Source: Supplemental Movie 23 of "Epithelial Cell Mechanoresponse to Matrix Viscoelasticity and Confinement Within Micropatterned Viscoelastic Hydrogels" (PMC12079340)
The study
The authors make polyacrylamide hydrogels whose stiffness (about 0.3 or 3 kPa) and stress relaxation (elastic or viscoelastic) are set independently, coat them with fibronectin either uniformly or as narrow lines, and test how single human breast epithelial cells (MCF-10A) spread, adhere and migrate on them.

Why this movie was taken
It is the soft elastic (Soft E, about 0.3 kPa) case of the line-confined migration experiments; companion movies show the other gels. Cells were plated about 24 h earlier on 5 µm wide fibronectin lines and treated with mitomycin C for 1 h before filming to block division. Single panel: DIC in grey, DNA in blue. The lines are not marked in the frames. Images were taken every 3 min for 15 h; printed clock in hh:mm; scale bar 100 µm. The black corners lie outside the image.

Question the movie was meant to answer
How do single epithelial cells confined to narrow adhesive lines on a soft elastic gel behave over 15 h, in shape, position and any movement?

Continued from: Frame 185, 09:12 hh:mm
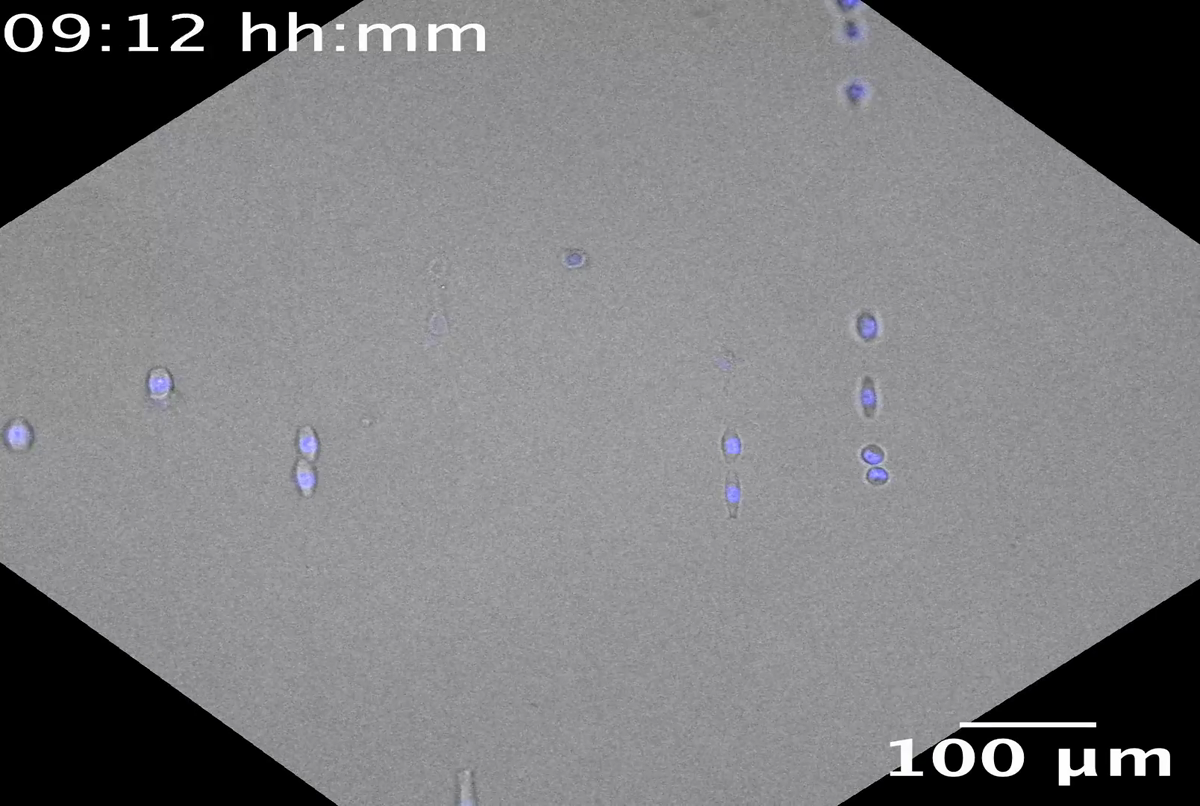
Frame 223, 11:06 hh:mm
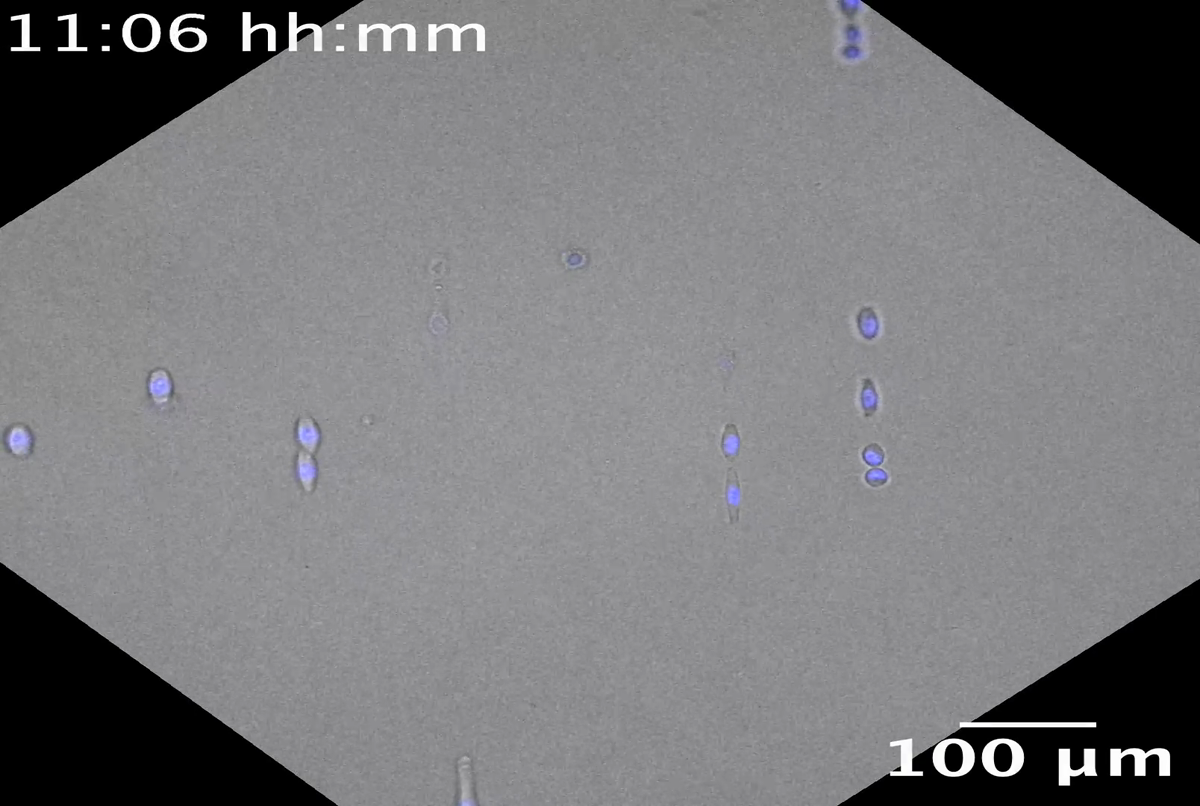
Separation along a line can be reversible. In the far upper chain, the rear cell left behind by the earlier break stays put until about 09:30, then travels roughly 40 µm to its former neighbour, most of it after 09:51. The neighbour first comes about 12 µm to meet it, then turns by about 10:20 and moves off ahead of it; their nuclei end about 19 µm apart, apparently with the cells touching again. At nearly 30 µm/h this looks like renewed crawling by both, although blur could hide a surviving tether pulling them together.

The left pair now makes a small net step. Its lower cell first slips outward, partly in one 4 µm jump at about 09:24, parting the nuclei to about 48 µm; the upper cell then edges the opposite way, and after 10:48 the lower one follows quickly. Both end about 10 µm further along, consistent with pulling through a contact.

At the lower edge, a cell's protrusion extends about 15 µm while its nucleus barely moves, so extension precedes body movement. Most other cells hold position, including the newly resolved round pair, which remains in contact and unspread.

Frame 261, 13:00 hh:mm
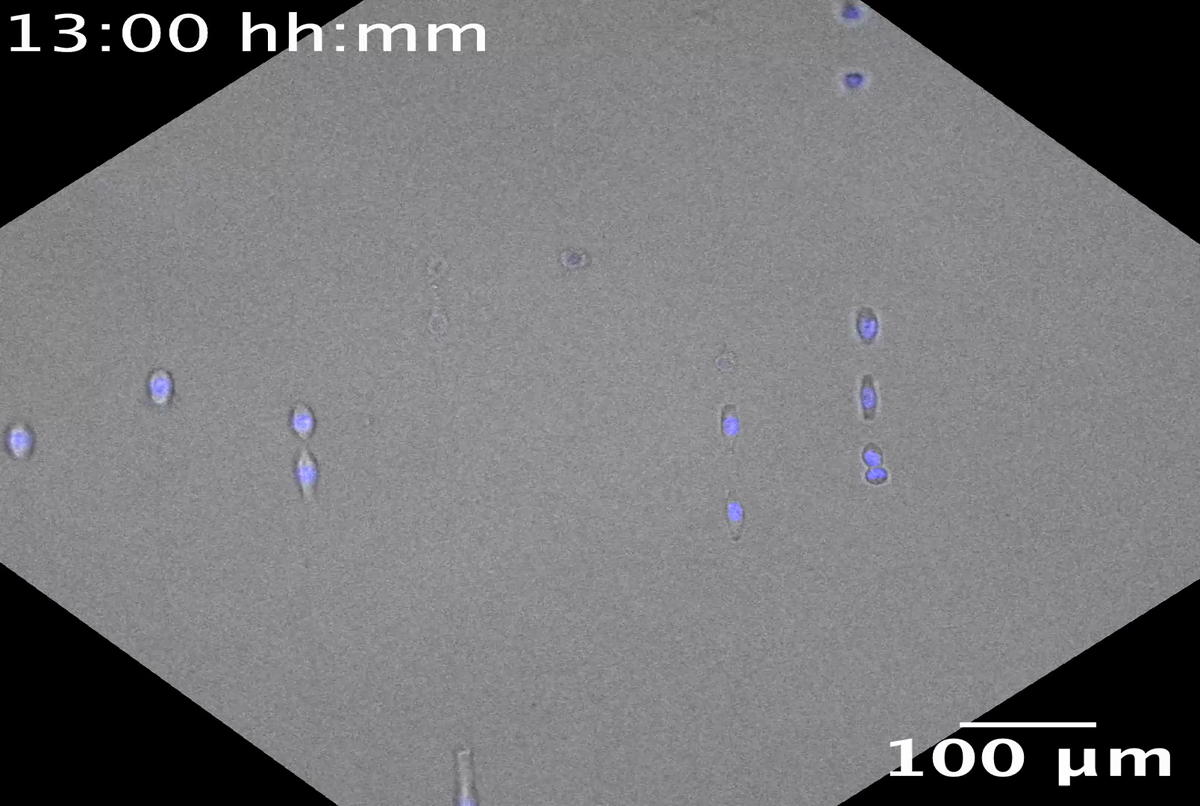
The cells along one line now part after meeting. The middle and lowest cells of the three-cell column, which had drawn almost end to end as spindles up to 50 µm long, leave in opposite directions by about 21 and 17 µm. The middle cell creeps off first, in small steps; the lowest waits until after 12:21, then moves quickly. I argued against repulsion when these cells had not touched, but this parting could be contact inhibition of locomotion, which makes neural crest cells colliding on fibronectin lines reverse [PMC3773336]. That response is quick, however, and an actual contact is not resolved here.

The left pair's lower cell snaps its rear forward by about 7 µm just after 11:06, and the pair shifts together until 12:00. The lower cell then reverses and stretches away, until nuclei are about 57 µm apart and the contact is too thin to see clearly, so opposed traction is probably loading it more than before.

In the far upper chain the rear cell travels back about 40 µm after 12:03. Its final separation, between 12:42 and 12:51, with rounding of both visible cells, resembles another junction failure, so its reunion was brief.

The isolated central cell, fading gradually and still in place as a pale ring, has now lost most of its DNA signal while moving cells keep theirs; it is probably dying.

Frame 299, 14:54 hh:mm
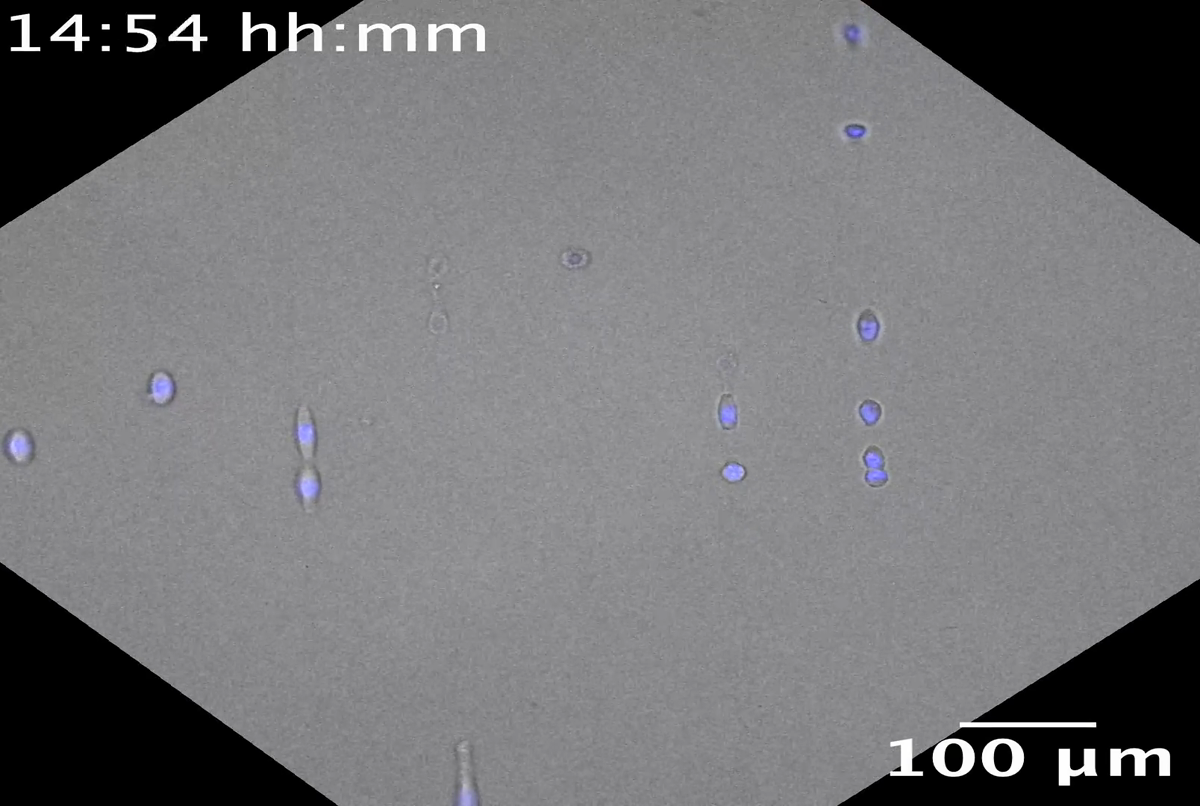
Cells on this gel can turn back on themselves within minutes. The lowest cell of the three-cell column moves about 28 µm further away until 13:36, shortens, pauses, then from about 13:54 travels roughly 67 µm in an hour back towards the middle cell. It crawls as a short teardrop, pointed in front at 14:03–14:30, and is nearly round by 14:54. Its opening burst was faster, but lasted minutes; this is the longest fast run so far. Any contact inhibition was therefore short-lived. A hidden tether could be pulling it back, but the middle cell shows no answering pull, so new polarity is likelier.

In the far upper chain, the inner cell covers about 57 µm at a steady 30 µm/h while staying almost perfectly round, so steady travel does not require an elongated cell. Its former partner turns and follows from about 13:45.

The broken pair's lower cell contracts about 16 µm towards its former partner by 13:57, then reverses some 33 µm and shortens to a compact body. The left pair advances about 13 µm together, its upper cell lengthening as it follows. The cells end up close across a very narrow contact that probably still coordinates them, though it is too thin to be sure it is unbroken. Faded cells and the round pair stay put.

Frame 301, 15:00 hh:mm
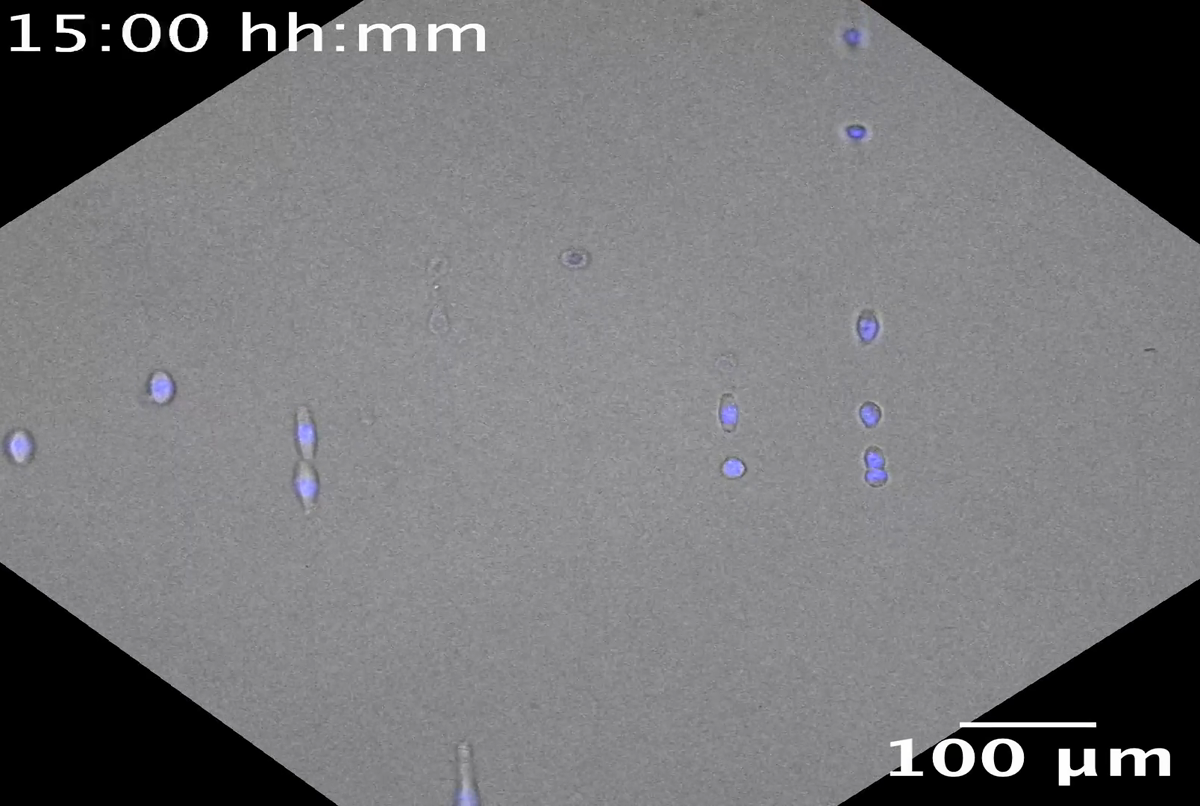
The lowest cell of the three-cell column keeps crawling towards the middle cell while still nearly round, advancing about 5 µm in these last six minutes, so its latest reversal is holding. The middle cell does not move measurably, so there is no answering pull, and the movie ends before they meet, so whether contact would turn them around remains open. The left pair stays end to end across a narrow waist with little net movement, as expected if opposing pulls are roughly balanced. The other cells barely change, and the faded ones show no recovery.

Over 15 hours, then, a narrow line on this soft elastic gel confines movement to one axis but does not give cells a lasting direction. Most living cells are ovals or short spindles about 25–50 µm long, moving in bursts with long pauses and reversals, probably because weak adhesions seldom stabilise a front. The left pair ends with the longest cells, near 60 µm each, but lone cells have reached about 50 µm, so a partner helps elongation at most modestly. Three apparent junction failures were followed by rounding, whereas the left pair's brief releases were not, so losing a neighbour's resistance is only one possible cause. Adhesions and forces were not measured here.

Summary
MCF-10A cells grip fibronectin through integrins and should move when protrusion and actomyosin contraction act on those adhesions. A soft gel probably keeps the adhesions weak, and the line leaves one axis to move along. Most living cells are ovals or short spindles, about 25–50 µm long; the frames are stretched about 1.5-fold across the lines, which makes them look rounder. The lowest cell of the three-cell column pulls into its own extension by 00:12, turns back by 01:36, parts from the middle cell around 12:21–13:00, and returns about 67 µm between 13:54 and 14:54.

Joined cells seem to pull on each other. The right-hand pair travels together until its contact thins to a strand and breaks at 04:03–04:06; both cells round up, and the lower one is a spindle again by 07:00. The far upper chain separates at 08:33–09:00, rejoins by 11:06 and parts again by 12:51. The left pair's nuclei go from roughly 28 to 59 µm apart and both cells lengthen, although the lower cell lets go and reaches back at 06:24 and 07:09. Next to the far-left cell, one of two tightly joined cells lifts off at 04:06–04:09 and is lost by about 09:00. Four other cells lose most DNA signal and are probably dying.

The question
The movie answers this partly. In shape, lone cells range from round to spindles about 50 µm long; the left pair's cells end longest, near 60 µm, so contact is not required for elongation. In position, movement stays within narrow columns, which probably mark the lines, and many cells barely shift. In movement, active cells burst, pause and reverse: about 90 µm/h for minutes (00:00–00:12), 67 µm/h for an hour (13:54–14:54), and more often near 30 µm/h. Truly single cells are few, and neighbours may influence many of these tracks. The lines are not visible, and adhesions and forces were not measured, so weak adhesion remains an inference. Comparing stiffness or stress relaxation needs the companion movies.

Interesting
1. Junction failure is followed by rapid separation and rounding (03:48–04:09; less clearly 08:33–09:00 and 12:42–12:51), yet the left pair's brief releases are not. Neighbours may supply resistance that the soft gel lacks. I am moderately confident that the contacts carry tension, less so that losing it causes the rounding. Laser-cut the contact, or block E-cadherin, with traction microscopy.

2. A round cell travels steadily: the far upper chain's inner cell covers about 57 µm at 30 µm/h from 13:00 to 14:54, and the lowest cell of the three-cell column is nearly round by the end of its fast run. They may be using low-adhesion, contraction-driven motility, as rounded amoeboid cancer cells do [PMC13286362], or small protrusions that DIC misses. The movement is clear, but the mechanism is uncertain. Image F-actin, myosin and paxillin live, and inhibit Arp2/3 or ROCK separately.

3. The cells that lose DNA signal hardly move beforehand: three have faded by 07:18, and an isolated one fades gradually until 13:00. Other nuclei keep their signal and the isolated cell stays in focus, so bleaching or focus alone is unlikely. Poor attachment may trigger anoikis, and the cell that lifts off at 04:09 fits that, but mitomycin or light exposure could contribute. I am fairly confident that the cells leaving faint outlines died, and unsure why. Use caspase and membrane-integrity dyes, with stiffer-gel, no-mitomycin and low-light controls.

